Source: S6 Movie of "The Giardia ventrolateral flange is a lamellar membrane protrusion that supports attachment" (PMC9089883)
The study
The authors study the ventrolateral flange, a thin sheet-like membrane protrusion around the ventro-lateral edge of the trophozoite of the intestinal parasite Giardia lamblia. They identify a flange protein, Flangin, and use imaging, knockdown and truncated proteins to ask how the flange is built and what it does.

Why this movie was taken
It follows a live trophozoite around the time of division, expressing a tetracycline-inducible N-terminal piece of Flangin (amino acids 1-362, containing the Bro1 domain) fused to mNeonGreen, in an otherwise wild-type background. The two panels show the same field: by appearance, DIC on the left and mNeonGreen fluorescence (shown in grey, reporting where the fragment is) on the right. According to the general methods, live cells were under agarose at 37 °C in low oxygen, and mitotic cells were enriched by albendazole treatment and washout. The printed clock runs from -02:11 to 04:39, apparently min:s, about 15 s per frame; what time zero marks is not stated. No scale bar is shown.

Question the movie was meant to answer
How do the cell and its flange behave around the time of division when this Flangin fragment is expressed?

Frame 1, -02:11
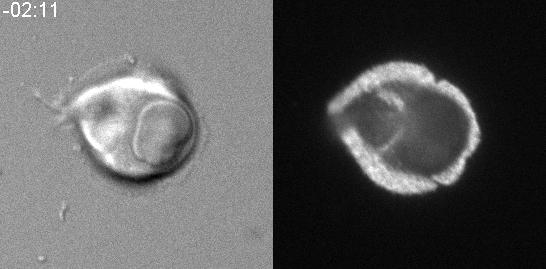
A Giardia trophozoite is a flattened, teardrop-shaped parasite that grips surfaces with a microtubule-based ventral disc, swims with eight flagella, and carries the ventrolateral flange, a thin membrane sheet around its edge that lies flat against the substrate in attached cells (PMC3150270). Each division must give both daughters a disc, flagella and a flange. Earlier work found that Giardia starts daughter separation with flagella-driven membrane tension instead of a myosin ring (cited in PMC8011197). The experiment tests where Flangin's N-terminal piece, with its Bro1 domain (a fold that in other eukaryotes often binds ESCRT-III proteins), goes as the flange is remodelled. Wild-type Flangin is still present, but the authors call this fragment dominant negative, so it may interfere with the normal protein.

The cell still looks undivided, with one disc outlined at its broad anterior, flagella trailing from its tapered posterior, and no furrow. The fragment is strongly concentrated in the flange, about twice as bright as over the cytoplasm, so the N-terminal piece can reach it, although full-length Flangin may help. The flange is broad along the flanks and narrower around the front, with paired notches probably where the anterior flagella exit, and open at the tail. Two weaker streaks behind the disc may be membrane folds bordering the ventral groove. The nuclei are not resolved, so the mitotic stage is uncertain.

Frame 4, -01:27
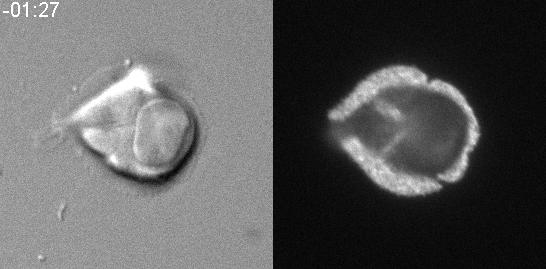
The cell body is changing shape faster than its flange, probably as flagella and internal cytoskeleton are repositioned before cytokinesis. Most of the change comes within about 15 s of -01:57: one flank, smoothly curved before, straightens and pushes out into a pointed shoulder beside the disc, near the flange notch on that side. The opposite flank becomes shallowly indented behind the disc. A flagellar axoneme pressing on the membrane could make the shoulder, since Giardia divides without myosin, but uneven swelling of the dorsal cytoplasm could too, and axonemes are not resolved here.

The fragment-labelled flange keeps almost the same outline, width and notches, and the streaks behind the disc persist. The flange is therefore not yet being visibly dismantled or split, and the deformation probably lies mostly in the dorsal body, above a still-anchored ventral rim. One disc outline remains, and no furrow cuts between prospective daughters, so the flank indentation alone is not evidence that cleavage has begun.

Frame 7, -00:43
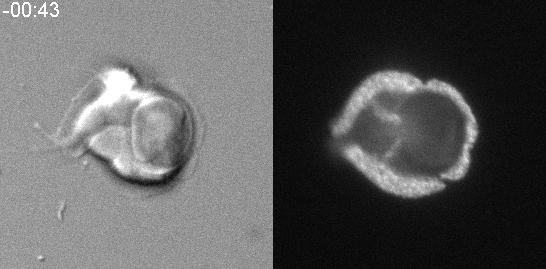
The cell is still actively deforming without dividing, and its tail now bends toward the less swollen flank, carrying the flange with it. The shoulder beside the disc thins to a finger by -01:13, broadens, then rounds into a knob by -00:43 as the flank behind it hollows. These reversals within 15 s suggest a force that comes and goes, probably flagellar beating or flexion by the caudal axoneme complex, rather than steady growth. Flowing or swelling cytoplasm could still contribute.

Where the body pulls inward, a thin sheet remains outside it, matching the fragment-labelled flange; this supports the earlier idea that the body moves within a more stable rim. That rim is not fixed everywhere: its arm on the shoulder side curves more steeply and its tip swings toward the other arm, narrowing the gap at the tail. The fragment stays in the flange and the notches persist. The crease between tail and disc looks sharper, but could be the ventral groove; there is still one disc outline and no clear furrow.

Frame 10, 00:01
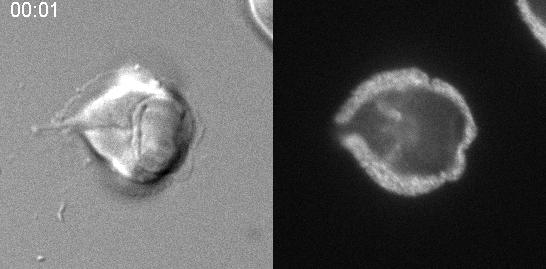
The ventral disc and the front of the flange are changing shape as the clock reaches zero, which in this study's other division movies marks the start of cytokinesis. Over the last 45 s the tail swings back in line with the cell axis, and the knob beside the disc spreads into a broad, peaked shoulder. This reversal fits transient flexion by caudal axonemes, though they are not resolved.

The disc has been narrowing along the cell axis, and a faint second line inside its rear margin at -00:14 becomes a clear pair of parallel lines at 00:01. The disc is probably bending or beginning to open; the parental disc is known to come apart during Giardia division, and a morpholino control cell also narrows its disc before cytokinesis. A second disc edge or a focus change could contribute. On the flank opposite the shoulder, the body blurs as if it too is lifting from the substrate. At the same time the anterior flange buckles inward on that side and the nearby notch becomes shallower, so the rim is now being deformed there. Its label remains strong, about 1.8 times the cytoplasm, and there is no furrow, so the flange is not yet being taken apart. A neighbouring cell entering the field also has a labelled rim.

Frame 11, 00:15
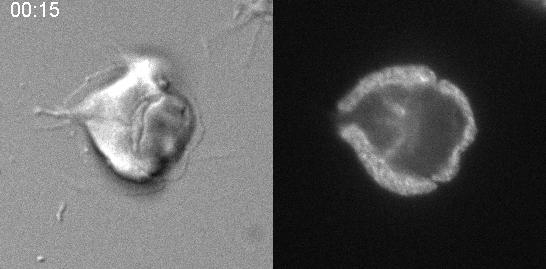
The anterior cytoskeleton is still being rearranged: the ventral disc keeps distorting, and the front of the flange now stands out as a segment distinct from its lateral arms. The disc's doubled rear margin persists but becomes more sinuous, and the smooth area in front of it turns uneven. A passing focus shift is therefore less likely, favouring bending or early opening of the disc, although a second edge at another depth remains possible.

The notch that had become shallower is deep again and lies farther back along the flank, so that loss was temporary. The inward buckle beside it persists. Notch depth probably follows movement of the anterior flagella or local tension, rather than loss of flange.

The shoulder narrows into a taller peak while the opposite flank fills out, consistent with shifting cytoplasm or axonemal pushing. A small round body beside the peak could be a bleb or a flagellum seen end-on. The labelled streaks behind the disc now nearly meet in a chevron, perhaps because their membrane folds are drawn together. There is still no furrow.

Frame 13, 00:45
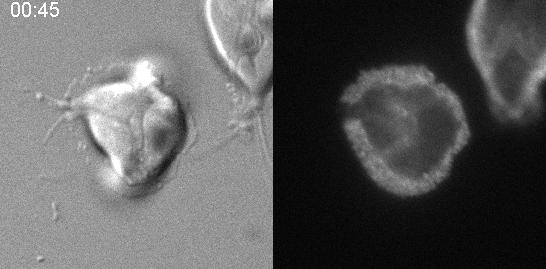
The flange itself is now being remodelled: its outer margin, smooth at 00:15, is frayed along the shoulder-side flank by 00:30 and scalloped around most of the rim by 00:45. Its tail-side tips draw apart and in, the notches become shallow and the anterior buckle partly straightens, so the rim rounds up. Beads and threads outside the labelled rim, especially near the tail, carry no clear fragment signal. They could be retraction fibres or shed membrane left as the edge lets go of the substrate, though some tail threads may be flagella. The labelled band keeps its width and stays nearly complete, so the flange is retracting or loosening rather than disappearing. The dimmer picture at 00:45 is mostly display scaling as a brighter neighbour enters. Still, the label's contrast over the cytoplasm has slipped from about 2.2-fold at the start to 1.6-fold at 00:30, which uniform bleaching would not do; some fragment may be leaving the rim, or the cytoplasm above may be thickening as the body rounds.

The disc's doubled margin gives way to a funnel-like crease, consistent with further bending or opening. The shoulder becomes a knob and the opposite flank a second bulge, both out of focus and probably raised. Body deformation is thus two-sided, but no furrow separates daughters.

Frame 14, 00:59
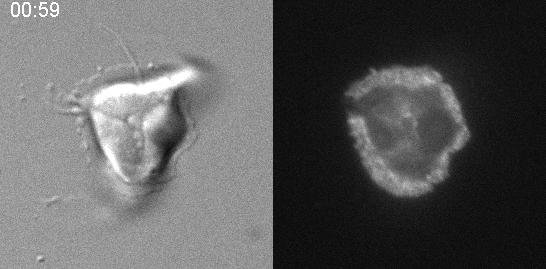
The dividing cell is now driving its body out on both sides while the flange stays behind. The knob on the shoulder side lengthens within about 15 s into a stiff-looking finger reaching forward past the labelled rim, its blurred tip suggesting that it is raised, and the opposite bulge becomes a diffuse, raised mass. In a morpholino control cell and in cells carrying full-length Flangin, the two daughters leave from opposite flanks within about half a minute of zero. The finger and the bulge are therefore probably the prospective daughters starting to pull apart, although no daughter disc is resolved here. The finger shows no clear fragment signal, so it is not new labelled flange. The body hollows at the front between the two, where those companion cells form their waist, but no cleft crosses the cell.

The anterior flange loses its rounded contour: it straightens or bends inward on either side of one point that hardly moves. That point is probably still attached while the adjoining rim is pulled in. Beads still trace a line outside the tail-side rim, supporting retraction from a former edge. The labelled band remains nearly continuous, so the flange is deforming rather than disassembling. Creases meeting near the cell centre suggest continued disc distortion.

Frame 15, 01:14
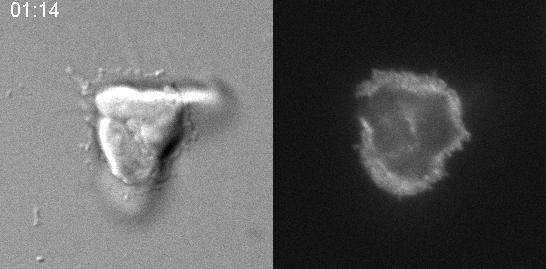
The two prospective daughters keep straining apart, but the parental flange is not being resorbed. In the companion cell with full-length Flangin, the bright rim has gone by 50 s after zero, its Flangin fills the cytoplasm, and only a thin bridge joins the daughters. Here, at 01:14, the fragment still marks a nearly continuous band of almost unchanged width on the flanks, so a delay in flange resorption is already apparent for this one cell.

The finger lengthens and swings toward the cell axis while staying straight, which suggests a stiff axonemal core. The opposite bulge stretches farther outward. Between them the front is drawn into a straight, slanting edge, the likeliest place for a cleavage furrow because the companion cells form their waist there. A notch also forms at the tail, where the former crease now separates two rounded lobes. It lies where the pointed tail has just drawn in and the gap between the flange arms widens by about a third, so tail retraction or a deepening ventral fold explains it better than cleavage. The tail normally does not touch the substrate (PMC3150270), which may be why it withdraws first.

The rim also pulls inward beside the front hollow, and its outer edge turns spiky. Beads left outside it fit retraction from adhesions, and the anterior point hardly moves, so it probably remains anchored.

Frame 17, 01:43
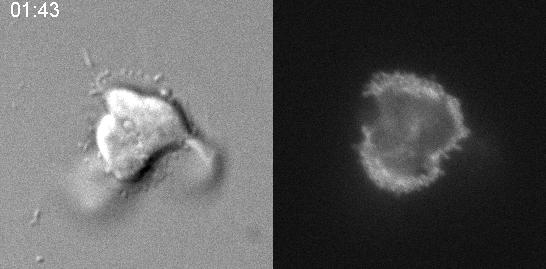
The dividing cell's raised parts are turning over a flange that stays in place, as if still tethered at the rim. The finger sweeps from the shoulder across the front, past the fixed anterior point, while the opposite bulge shifts back toward the tail. Both move in the same rotational sense, as two daughters facing opposite ways would if each swam forward while tied to the same anchored body; flagella probably supply the force, though their beating is not resolved.

The finger also narrows at its base and curls, so it is less stiff than I suggested; a drawn-out daughter lobe containing a bending axoneme fits well. A very faint haze of fragment signal follows it, probably the cytoplasmic pool out of focus.

The front edge between finger and bulge becomes concave, as expected of an early cleft, and the labelled rim is pulled in beside it. The indentation at the tail sharpens into a V, with a dark gap in the dim cytoplasmic signal, while the gap between the flange arms keeps widening; this fits withdrawal of the tail more than a furrow. The labelled flange tightens on the shoulder side and stays ragged. It is still a single parental rim, and no daughter rims are visible.

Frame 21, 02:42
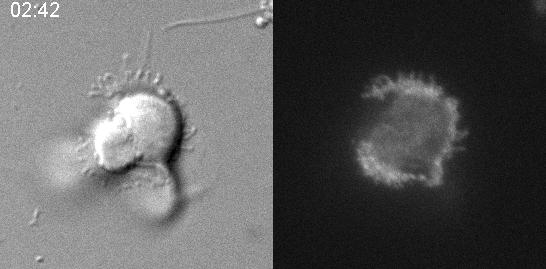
The cell is drawing its body away from the substrate-side flange, which lags behind as a partly detached labelled rim. The main body rounds into two unequal lobes, and clear space opens between it and the flange arm on the larger lobe's side of the tail. That arm frays into spikes and loops. Many of the spikes now carry the fragment, so flange membrane is probably being pulled into retraction fibres. The other arm's tip retreats, and the tail gap is now about twice as wide as at the start.

The supposedly fixed anterior point also gives way, leaving fibres, while a new corner of rim is drawn out beneath the former finger. That finger broadens into a raised lobe with a thin process, probably a flagellum, which supports reading it as a prospective daughter. It and the opposite bulge swing back and forth before advancing in the same rotational sense, consistent with swimming daughters that remain tied to the anchored body. Their stretched parts have not parted from it, although the full-length Flangin cell had separated to a thin bridge within 50 s of zero.

The tail notch is clearest at 02:13, then becomes shallower, as a fold or a shape change would, so it does not show steady furrow ingression. No labelled daughter rim is visible.

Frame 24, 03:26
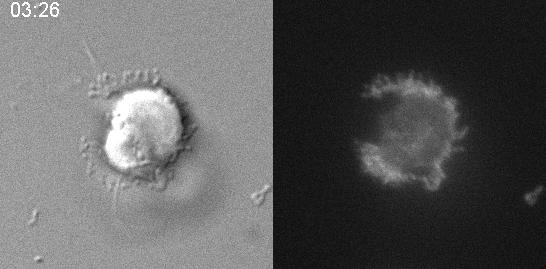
The part of the cell near the substrate gathers into a compact, rounder body, while its projections lift away and the flange stays behind on the substrate. The former finger, by now a broad lobe, narrows to a ridge at 02:57. By 03:11 both it and the tail-side bulge have largely left the focal plane. One blurred mass stays clear above the front rim and a fainter patch remains on the bulge's side, so the prospective daughters have probably risen or swung rather than been reabsorbed, but I cannot follow each one. The body then changes little until 03:26.

The smaller lobe draws away from its flange arm, opening clear space inside the beaded edge. The fragment-labelled arms and spikes hardly move, and the gap between the arm tips stays constant, suggesting they are still adherent. Only the drawn-out front corner changes, curling into a small loop, perhaps as the pull on it shifts.

The tail notch remains shallow, cleavage is still unproven, and no daughter rim is labelled. A labelled scrap settles near the cell between 03:11 and 03:26. It could be shed flange membrane, but a labelled neighbour had passed along the same side of the field at about 02:27, so either cell could be its source.

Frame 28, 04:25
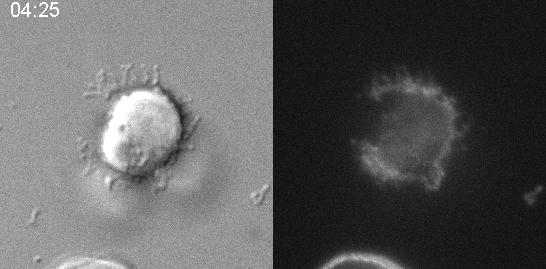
The cell's substrate-side body rounds up into a single oval, while two out-of-focus lobes stand above its front and bulge-side rim. They reappear by 03:41 in nearly the same directions from the body as the two projections at 02:57, so they are probably those same projections, the two prospective daughters, still joined to a body that has not let go. No cleft between them can be resolved out of focus. The tail notch fills in by 03:55, leaving only a small pit near its former position, so it was a passing fold or shape change and not a furrow.

Fine threads, probably flagella, shift or vanish between frames, so the flagella are probably still moving and the cell is still alive. The fragment-labelled flange keeps its position and nearly its width, and the gap between its arms does not change. Its shoulder-side arm grows patchier and some spikes lengthen slightly, consistent with very slow retraction from adhesions. Its contrast over the cytoplasm hardly falls, so most of the dimming is probably bleaching. Thus resorption has stalled. A neighbour entering the field has a smooth, bright rim, so the fragment alone does not make every flange fray. No daughter rim is visible.

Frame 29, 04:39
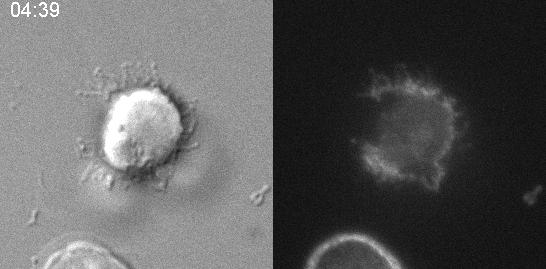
The cell ends the movie stalled, with its parental flange still on the substrate more than four and a half minutes after zero and no completed division in this plane. The oval body and the flange arms keep their positions between the last two frames. A few more beaded fibres show beside the body, especially below the larger flange arm; they probably are membrane still stuck to the substrate, though a small focus shift could also reveal them. The two raised lobes stay out of focus and become fainter, so whether these probable daughters are separating remains unresolved.

The fragment-labelled flange is still about 1.4 to 1.8 times brighter than the cytoplasm, and its flank bands are only about a tenth to a fifth narrower than at the start. The drawn-out front corner sharpens into a narrow, pointed loop, consistent with membrane under tension. The neighbour moves farther into view with its smooth rim still bright, so fraying is not general in this field, although the neighbour's stage is unknown. The full-length Flangin cell, by contrast, lost its rim within 50 s of zero. The persistence here fits a fragment that interferes with flange resorption, but one cell cannot prove it, and the authors imaged a matching cell without fluorescence to avoid oxidative stress, which may also slow this one. No labelled daughter flange or completed furrow is seen.

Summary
Giardia's ventrolateral flange is a thin membrane rim around the cell, and the parasite normally resorbs it as it divides and regrows it in two daughters. Here the dominant-negative Flangin fragment marks one parental flange that is not resorbed. From -02:11 until about zero, probably the start of cytokinesis, the rim stays smooth and notched while the body above it bulges and the tail bends. The disc narrows, and between -00:14 and 00:01 its rear margin doubles and the anterior flange buckles, consistent with the disc bending or beginning to open. Between 00:30 and 00:45 the flange edge frays and draws in. By 00:59 the body stretches out on both flanks; the two raised projections, probably the prospective daughters, then swing in one rotational sense as if tethered. By 02:42 the body has pulled away from parts of the rim, and labelled spikes, probably retraction fibres, remain on the substrate. A notch at the tail, clearest at 02:13, fills in by 03:55 and was not a furrow. At 04:39 a rounded body sits inside a spiky, incomplete rim, with two raised lobes out of focus and division unfinished.

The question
The movie answers it in part. The fragment reaches the flange and stays on it. The rim passes from a smooth band (-02:11, 00:01) through a ragged, retracting edge (00:59) to a fibrous remnant (02:42, 04:39), but its flank bands lose only about a tenth to a fifth of their width. In the companion movie with full-length Flangin, the bright rim is gone and Flangin fills the cytoplasm by 50 s after zero, with the daughters joined only by a thin bridge. A companion cell with this same fragment, filmed in DIC alone, divides at about 8 minutes and also keeps part of its flange. Together these support failed flange resorption holding the daughters back. The movie does not show completed cytokinesis, resolved daughter discs or a new flange. It is one cell, and the fluorescence exposure may itself cause stress and worsen the stall.

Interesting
1. Disc distortion (-00:14 to 00:01) precedes flange fraying (00:30 to 00:45). Loss of disc grip might shift load onto the rim, or one mitotic signal might loosen both. The order is clear in this cell, the link is a guess. Image many cells with disc and flange markers, with and without the fragment.

2. The daughters seem to pull against a flange that stays stuck (01:43 to 04:39), leaving labelled fibres. The flange lies flat on the substrate in attached interphase cells (PMC3150270), so an unresorbed rim could act as a tether. I am fairly confident of local tethering, less that it is what stops division. Test on non-adhesive substrates, and with fragment cells filmed in low light.

3. The fragment's contrast over the cytoplasm falls from about 2.2-fold (-02:11) to 1.6-fold (00:30), then hardly changes. Some fragment may leave the rim before release stalls, though a thickening body could give the same drop. Confidence is low. Photoconvert the parental flange and follow whether the label is released, shed or inherited. The labelled scrap (03:26) is weak evidence for shedding, because a labelled neighbour had passed nearby.

